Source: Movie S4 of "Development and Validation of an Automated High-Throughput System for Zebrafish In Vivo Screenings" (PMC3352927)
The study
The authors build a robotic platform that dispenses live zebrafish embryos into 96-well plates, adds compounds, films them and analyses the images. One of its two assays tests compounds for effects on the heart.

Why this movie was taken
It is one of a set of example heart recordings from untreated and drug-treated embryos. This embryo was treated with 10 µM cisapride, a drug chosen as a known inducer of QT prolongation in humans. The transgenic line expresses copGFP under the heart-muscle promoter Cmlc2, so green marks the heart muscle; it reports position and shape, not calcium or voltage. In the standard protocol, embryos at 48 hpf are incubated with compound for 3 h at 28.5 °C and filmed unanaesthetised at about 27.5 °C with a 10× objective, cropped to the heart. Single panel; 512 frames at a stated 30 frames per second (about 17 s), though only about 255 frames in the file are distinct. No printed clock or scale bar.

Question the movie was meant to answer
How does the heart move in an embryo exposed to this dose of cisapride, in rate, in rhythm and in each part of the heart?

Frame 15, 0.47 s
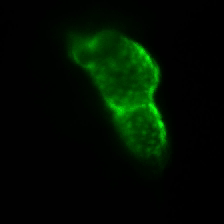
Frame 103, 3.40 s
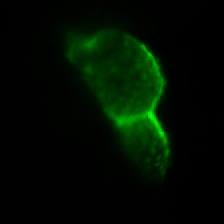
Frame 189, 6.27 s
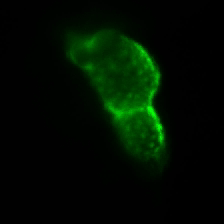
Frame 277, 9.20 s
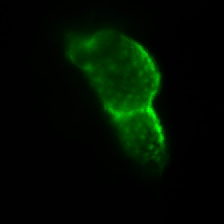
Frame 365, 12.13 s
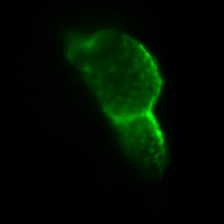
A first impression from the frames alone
Small beats look like incomplete atrial emptying rather than an underfilled atrium. Seen, from the earlier outline measurements: in the small beats the relaxed atrium reaches nearly its usual size but closes down less. Inference: if venous return had simply fallen, the relaxed atrium should also be smaller. A normal filled size with a larger residual size points instead to weaker or incompletely recruited atrial contraction, or to a ventricle that resists filling, for example through incomplete relaxation. Either could in principle follow altered repolarisation, but nothing here shows that. Projected outlines can hide volume changes in depth, so this narrows the causes without settling them.

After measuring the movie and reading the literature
Atrium empties nearly normally, ventricle swells less
In one cisapride-treated zebrafish embryo, nine beats in a row started from a normally filled atrium and emptied it, in outline, about 90% as much as usual, yet the ventricle's outline swelled only about 55% as much; low venous return is therefore unlikely, but whether the ventricle resists filling is untested.

The reader's description holds; its cause does not follow from this movie. What would decide it is missing: volumes, flow direction, and ventricular calcium or voltage.

The lower thin-walled chamber is taken as the atrium because it contracts briefly and the upper chamber swells at once. In 9 of 9 run beats (onsets frames 156-273) the relaxed atrium lies within the range of the 20 large beats, and the contracted atrium is larger than in any of them: means 4654 against 4664 px relaxed and 2826 against 2650 px contracted for 10 neighbouring large beats. A simple fall in venous return is therefore unlikely, as the reader argued.

Between the two remaining causes the outlines lean toward the ventricle. Atrial emptying is about 90% of usual by area, or 84% by length times width squared, while ventricular gain is about 55%. When 1200 px has left the atrium, ventricular gain is below that of every large beat in 9 of 9 run beats; at 400 px in 7 of 9. So the deficit appears during the stroke and not only at its end.

Several results go the other way. The atrium empties more slowly, 1035 against 1294 px per frame, and narrows less. Ventricular gain and atrial emptying fall together over all 34 beats (r=0.98), a graded relation with five intermediate or small beats outside the run, not a switch. Resting ventricular size follows the previous stroke more than it predicts the next, so the slightly smaller, brighter resting ventricle may be a result. Integrated atrial fluorescence falls 7% in small beats and 17% in large ones, so depth or focus may differ although sharpness does not. Total outline dips 5-9% in small beats and at most 3% in large ones; whether that blood goes upstream or into depth is unseen.

Recording artefacts are unlikely: frames are distinct, phase-folded groups separate, period is unchanged, and control, lidocaine and terfenadine hearts vary by under 1% against 8.2% here. Nitrendipine shows no measurable beat. No second cisapride movie exists, so drug dependence is untested.

The paper calls this movie 'ventricular failure' and tabulates that class; nothing read there measures filling. Near-constant total outline in large beats and synchronous atrial refilling fit passive to-and-fro flow but do not prove it. Ventricular failure under cisapride is known; reversing AV flow is normal at this age. What is left is a graded, rate-independent filling change in one embryo and one full episode: modest interest.

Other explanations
1. Weak or partial atrial contraction as primary cause (about 25%). For: 9 of 9 run beats empty less; peak emptying rate down 20%; width shortening down a third; ventricular gain tracks emptying across all 34 beats (r=0.98). Against: a 10-16% loss does not by itself give a 45% smaller gain, unless ventricular outline responds very non-linearly to volume.
2. Projection, rotation or depth (about 25%). For: one view; outline area not conserved; integrated atrial fluorescence falls 7% in run beats and 17% in large ones, so focus or partition differs between beat types; a rigid shift of about 1.3 px near the run's start. Against: sharpness equal; the shift persists after strokes recover; relaxed atrium unchanged.
3. Blood pushed back to the sinus venosus: may be cause or consequence, inseparable without a blood marker; included in the best explanation.
4. Lower venous return (under 5%). Against: 0 of 9 relaxed atria outside the large-beat range.
5. Sampling, duplicates, threshold, bleaching (under 3%). Against; whole-heart dip separates 9 of 9 without the dividing line.

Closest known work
Nearest opened: PMC7844309 (passages), review of zebrafish long-QT models. Same: lists cisapride 10 µM ventricular failure, silent ventricle in zkcnh2 mutants, switching between 2:1 and 1:1 rhythm. Left as new: graded change of ventricular filling over successive beats with constant rate and constant relaxed atrium, in one embryo.
PMC2773122 (opened in part): reversing AV flow is normal at 36-58 hpf. Differs: no drug; flow measured.
PMC10060984 (opened in part): higher atrial preload at 48 hpf raises atrial stroke area without rate change. Differs: here relaxed atrial size does not change.
PMC8771564 (opened in part): calcium with contraction in larvae; cites 20-fold internal cisapride. Differs: no matching event in passages read.
PMC2291041 (abstract opening only): ventricular systolic and diastolic wall motion; not opened.

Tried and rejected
Exact duplicate or spliced frames: none (smallest frame difference 0.61). Sampling beat: phase-folded groups separate. Rate dependence: preceding interval rho=0.03. Dependence on atrial filling: rho=0.08, p=0.65. Threshold and bleaching: masks agree; threshold 25 failed on the dim expanded atrium and was not used for it. Dividing-line error: would trade area one for one, not 4.4 to 1, and the whole-heart dip does not use the line. AV-plane position as a measure of atrial emptying: rejected, because the atrium itself shifts when the ventricle fills. Two-state switching: rejected, the beats are graded. Resting ventricular size as predictor: came out against the ventricular-cause reading.

